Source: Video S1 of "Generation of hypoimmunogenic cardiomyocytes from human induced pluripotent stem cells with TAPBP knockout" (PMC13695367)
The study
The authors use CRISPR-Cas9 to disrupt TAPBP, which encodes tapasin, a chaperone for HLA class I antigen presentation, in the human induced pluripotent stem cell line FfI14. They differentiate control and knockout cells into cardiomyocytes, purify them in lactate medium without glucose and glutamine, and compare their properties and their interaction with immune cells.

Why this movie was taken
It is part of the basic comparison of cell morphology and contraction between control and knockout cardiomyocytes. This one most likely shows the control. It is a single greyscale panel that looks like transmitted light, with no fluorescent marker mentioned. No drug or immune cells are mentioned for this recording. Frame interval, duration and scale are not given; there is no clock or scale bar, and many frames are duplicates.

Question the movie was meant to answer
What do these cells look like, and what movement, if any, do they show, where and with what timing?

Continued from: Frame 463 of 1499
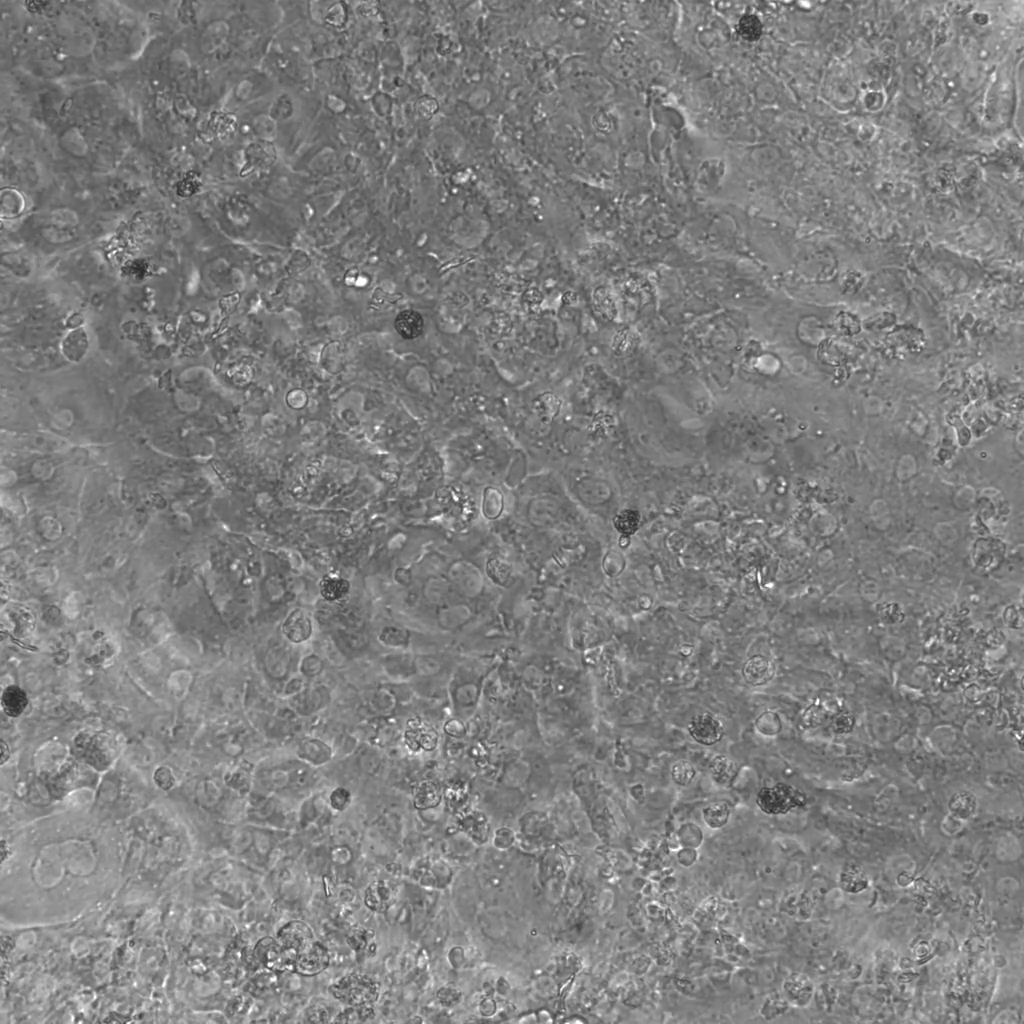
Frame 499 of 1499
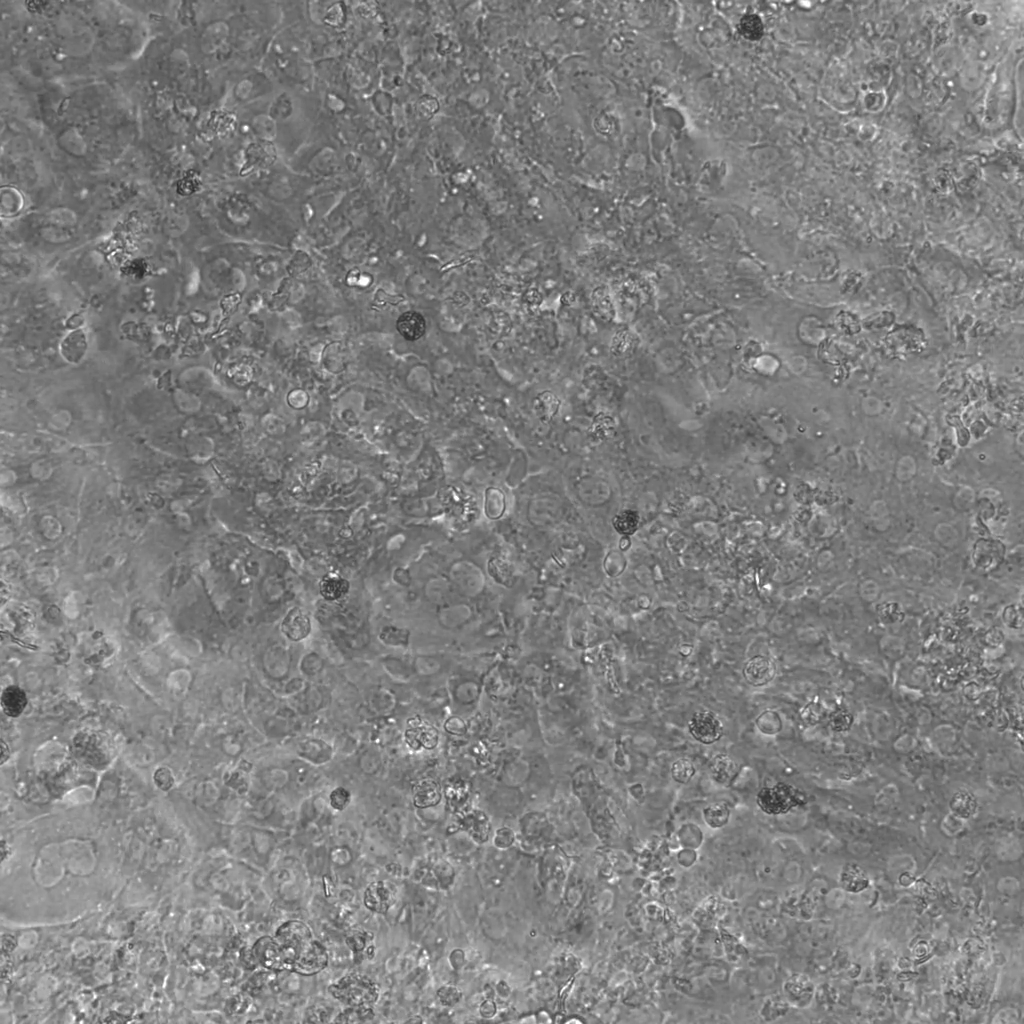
The sheet relaxes rapidly here and ends the second beat. First the dark clump swings outward beyond its resting place while the central dark sphere makes its farthest excursion toward the opposite side. Within about 20 frames both reverse, and the central sphere, the bright refractile pair, the upright oval cell and the budded sphere all head back to where they were before the beat. The move toward the clump is thus a recoil toward rest, not a new pull.

The brief overshoot suggests that cells near the clump had already let go and were being stretched by others still pulling. When those also released, as calcium fell and tropomyosin covered actin again, elastic recoil of cells and matrix brought the field back together. Roughly a quarter to a third of the displacement remains at the end, and the return is slowing. The sheet stays attached.

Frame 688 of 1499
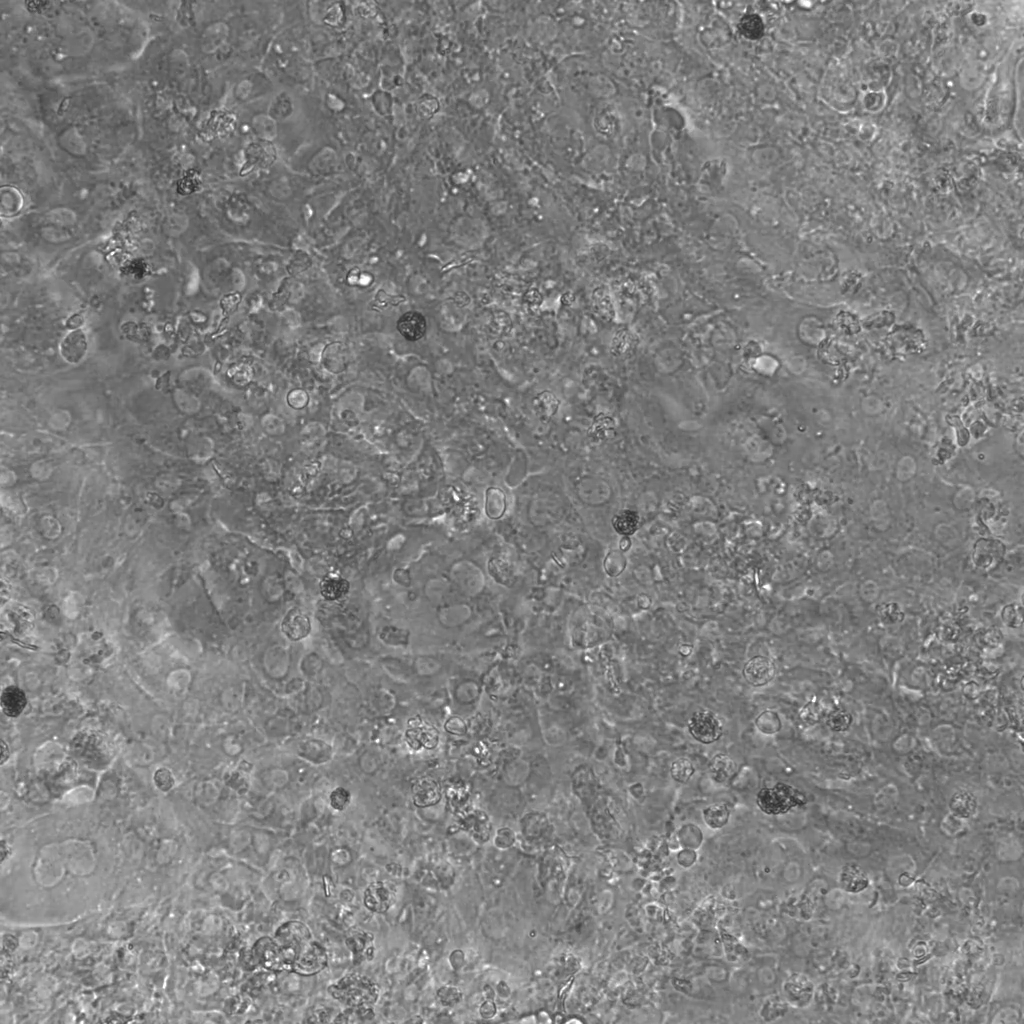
The sheet completes its relaxation and then rests for most of this long interval. The central dark sphere, the bright refractile pair and the upright oval cell creep the last small distance to their resting places, mostly within the first 50 frames, and then hold them. No beat falls within the stretch. A faint out-of-focus shadow keeps drifting over the cells, so time is passing while the tissue is still.

This is probably diastole: calcium is low, few myosin heads are bound, and the held position is rest rather than sustained shortening. At the very last frame the clump and the granular spheres near it begin to stir very slightly, which may be the first sign of the next beat. The cells keep their outlines and attachments, arguing against contracture.

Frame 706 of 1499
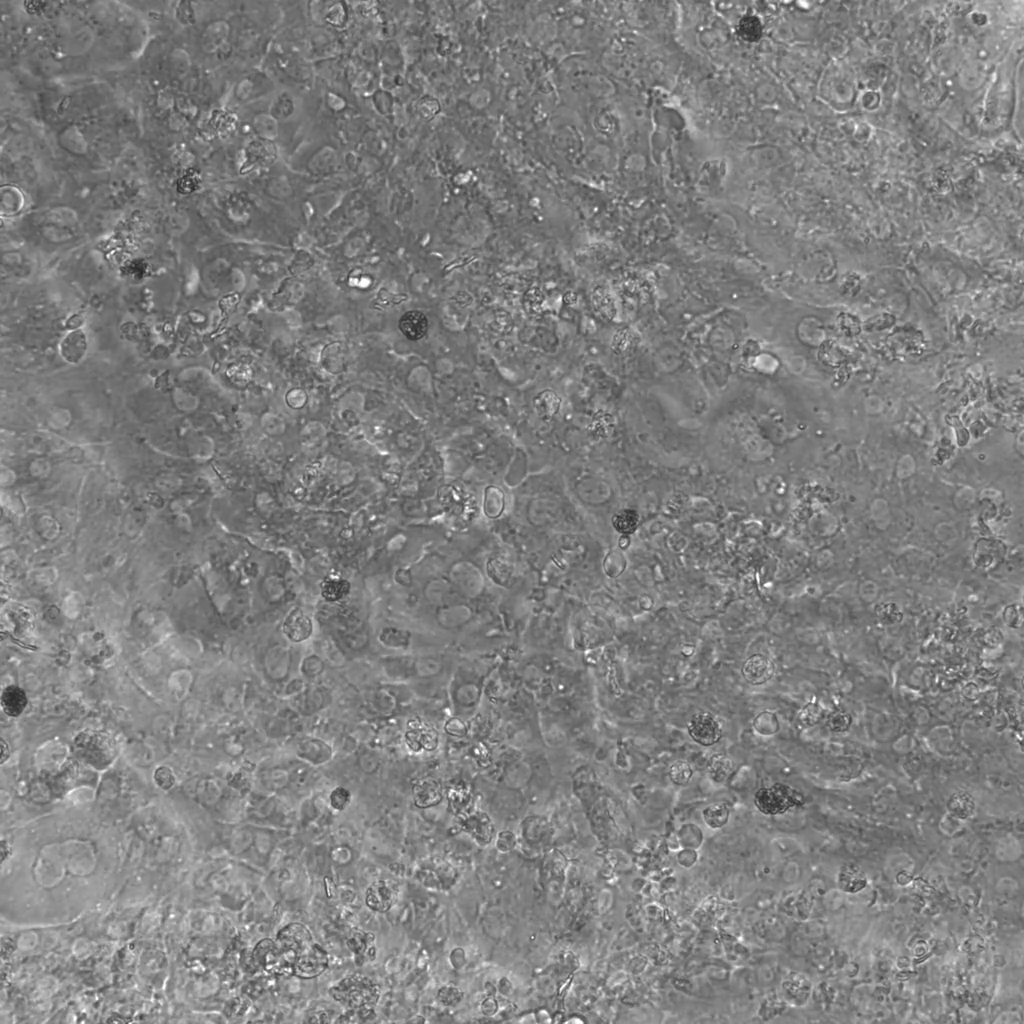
The sheet contracts in its third beat. From near rest, half of the displacement is reached in about five frames and nine tenths in about 14. The dark clump and the upper-edge sphere move toward the middle, the granular spheres beside the clump move to meet it, and the bright refractile pair approaches the central dark sphere. The small clear round cell shifts the other way, and the large spread cell's nucleus only slightly. Several groups of cells are shortening at once and stretching the softer tissue between them.

The landmarks set off in the same directions as in the first two beats, and the start comes about 345 frames after the last one. Repeated timing with a repeated pattern is best explained by one rhythm re-exciting the same connected cells, with a calcium rise letting myosin pull in each. Relaxation is not yet visible in this beat.

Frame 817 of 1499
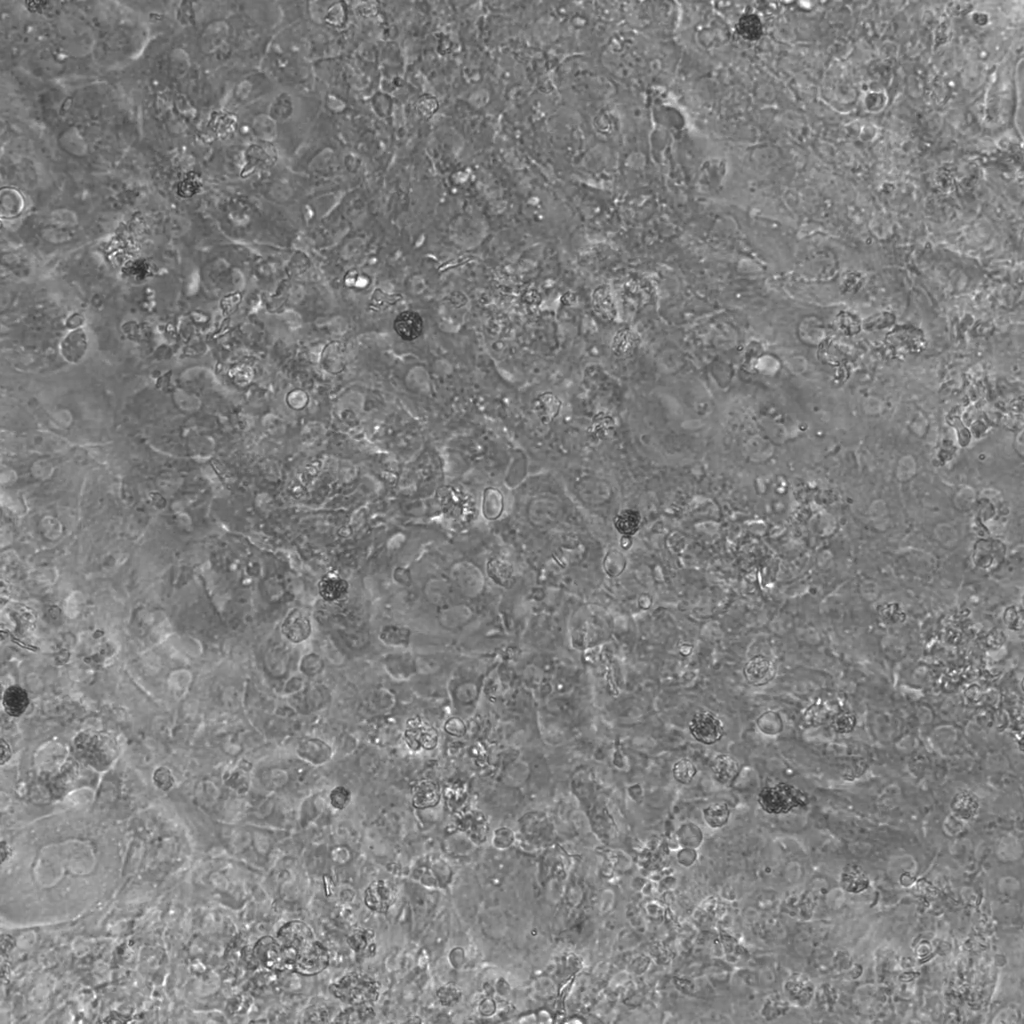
The sheet stays contracted through this interval and reaches the brink of relaxation at its end. The central dark sphere swings away from the dark clump, past its resting place, while the dark sphere on the opposite side moves to meet it. The clump, held inward for most of the time, finally lets go and swings outward beyond rest. The region between them is stretched while other parts of the sheet still hold tension, and most of the field remains displaced.

The same sequence of early pull, reversal of the middle and early release near the clump occurred in the previous beats. It is therefore a stable property of how the cells are arranged, probably because some groups shorten later or hold force longer than others. Calcium is probably still high in the cells that are pulling, and has perhaps already fallen around the clump; no calcium signal is visible to show this.

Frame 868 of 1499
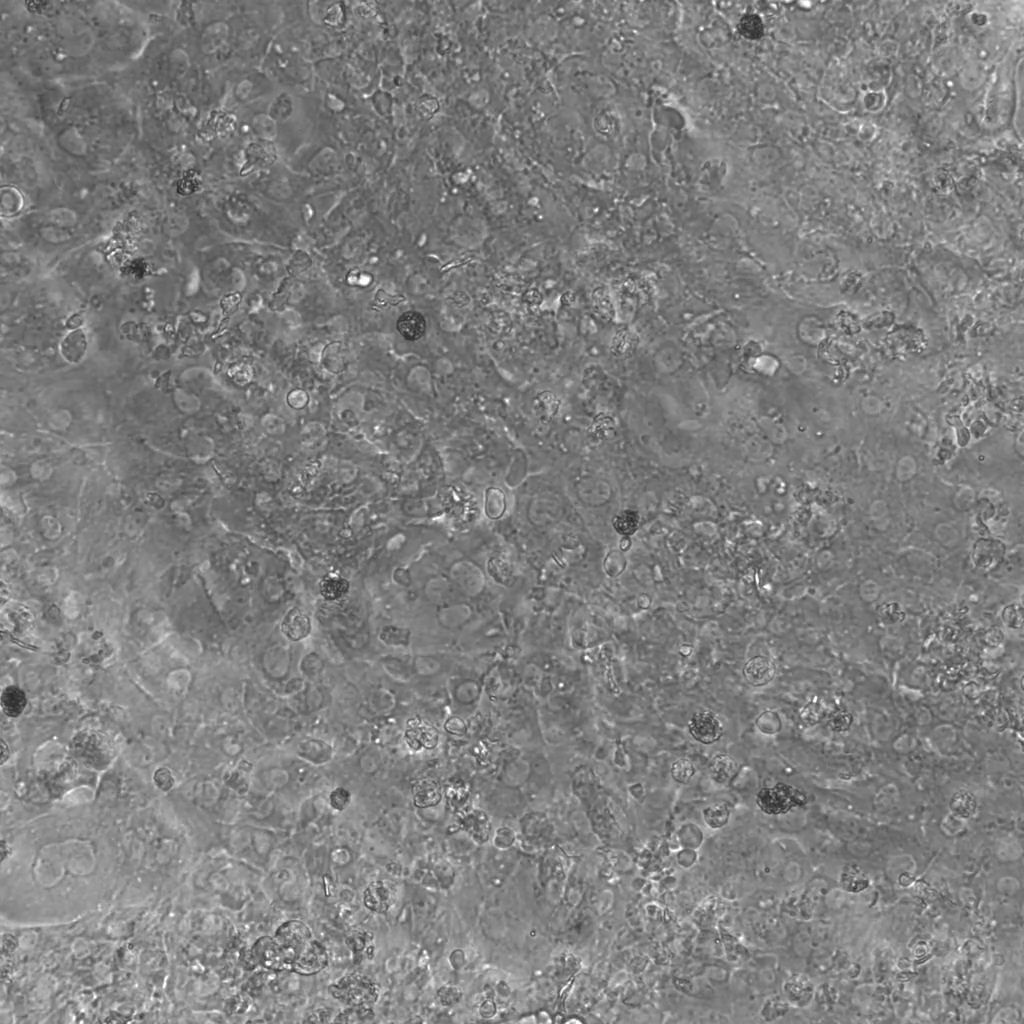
The sheet relaxes, ending the third beat. The central dark sphere, the bright refractile pair and the upright oval cell return toward the dark clump's side, the clump comes back inward from its outward swing, and the dark sphere on the opposite side moves out again. All of these movements end close to the resting positions held before the beat, so they are recoil, not a new inward stroke.

Half of the displacement is gone within about 20 frames, and a slower creep follows. This fits calcium clearance and myosin release in most cells at nearly the same time, followed by viscoelastic settling. The two sides of the middle reverse together because they were pulled by the same shortened tissue and are released with it. The large spread cell's nucleus again barely moves. Three complete beats have now been recorded, each with the same pattern.

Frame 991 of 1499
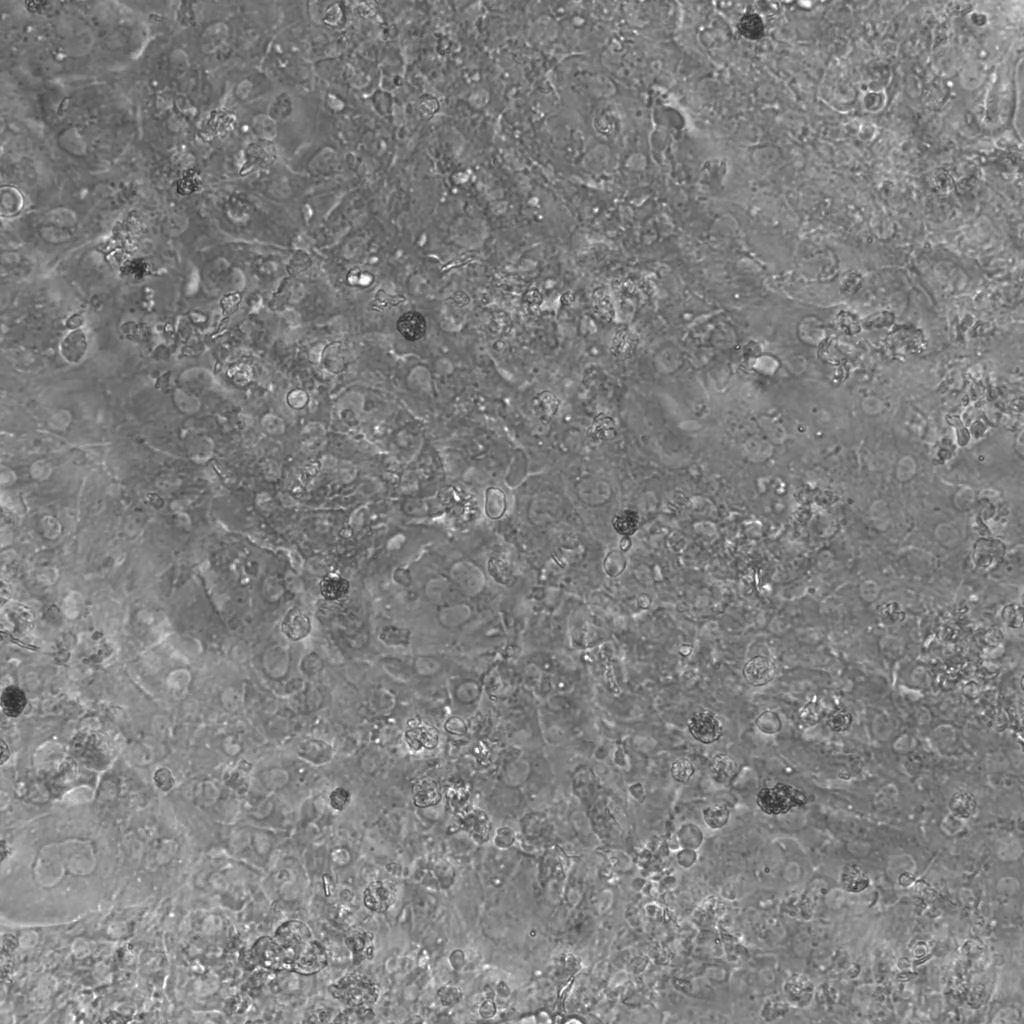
The sheet rests after completing its third beat. The central dark sphere, the upright oval cell, the budded sphere and the dark clump creep the last trace of the way back and then hold their places. A faint change in the flat cytoplasm beside the bright refractile body comes from an out-of-focus shadow drifting across it, probably something floating in the medium, and does not show a change in the cells.

Cardiomyocytes beating slowly spend much of each cycle in diastole, with calcium low and few myosin heads bound. The position held here matches the one before each beat, so it is the relaxed state and not sustained shortening. No beat occurs during the interval. The intact borders and nuclei argue against damaging contracture.

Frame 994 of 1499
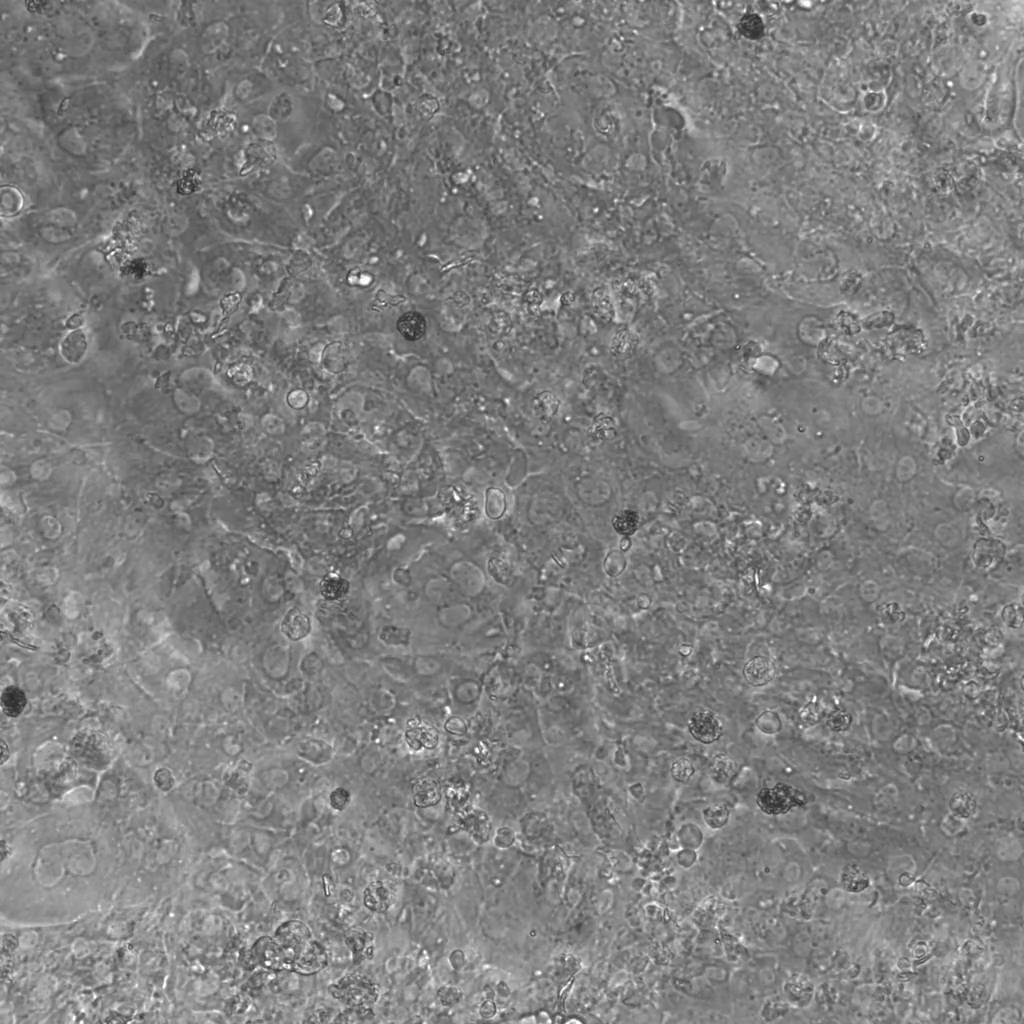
The sheet remains at rest over these three frames. The dark granular spheres, the surrounding nuclei, the central dark sphere and the dark clump keep their positions, so no pull is passing between neighbours at a detectable level. Only the faint shadow of something floating above the cells shifts slightly.

This extends the diastolic pause after the third beat: calcium is probably low, and tropomyosin keeps most myosin heads off actin. The stretch is too short to add anything about rhythm. It does show how still the tissue is when no beat is under way, which makes the small movements during beats easier to trust.

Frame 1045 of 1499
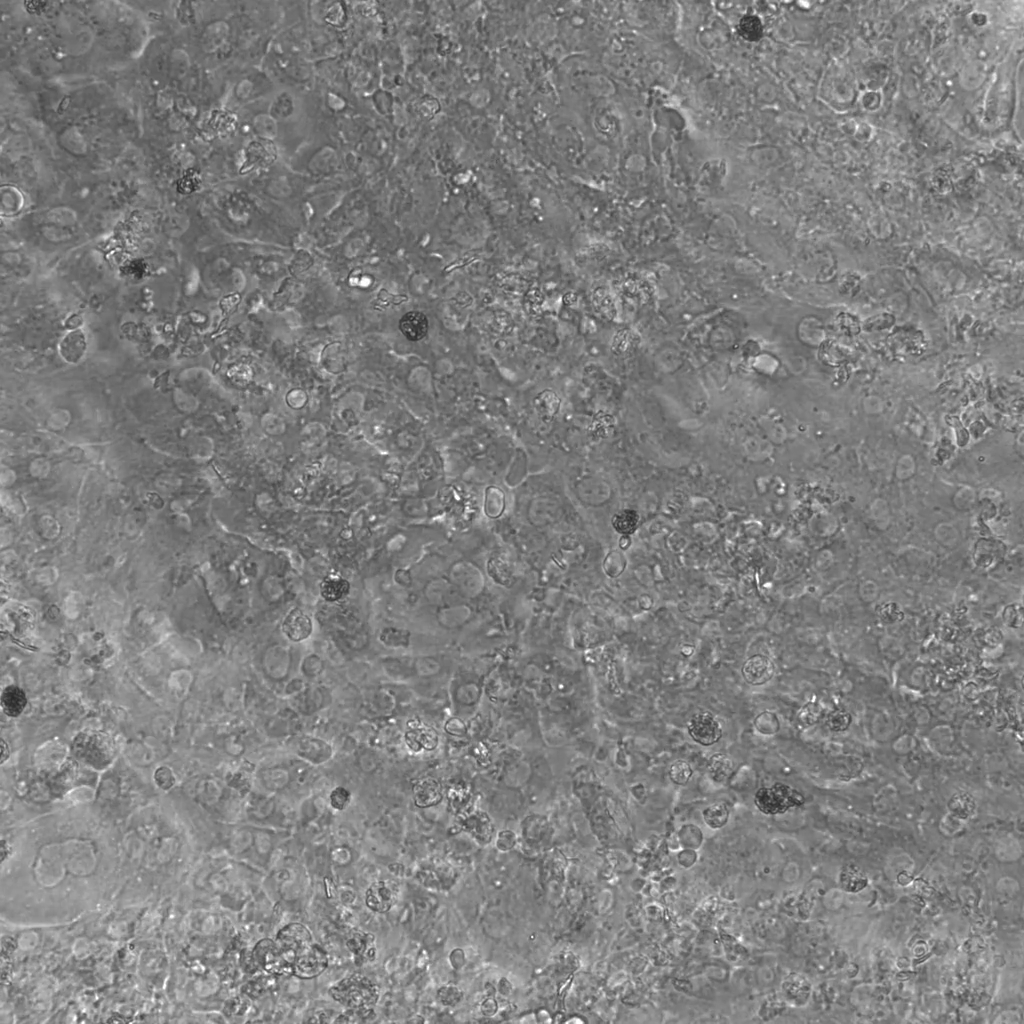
The sheet rests and then contracts at the end of this interval, in its fourth beat. After about 40 still frames, most of the stroke takes place in the last 12. The central dark sphere and the bright refractile pair shift as in earlier beats, the dark clump moves back toward the middle, and the upright oval cell shifts toward the central sphere. The large spread cell's nucleus shifts only slightly, so connected cells are pulling locally.

The start again comes about 345 frames after the previous one, within about a frame of the earlier intervals. Such regularity fits spontaneous pacemaking by cells in or beyond the field, with each action potential spreading through gap junctions and raising calcium nearly everywhere at once. Recoil of this beat is not yet visible. The rate in beats per minute remains unknown because the frame interval is not given.

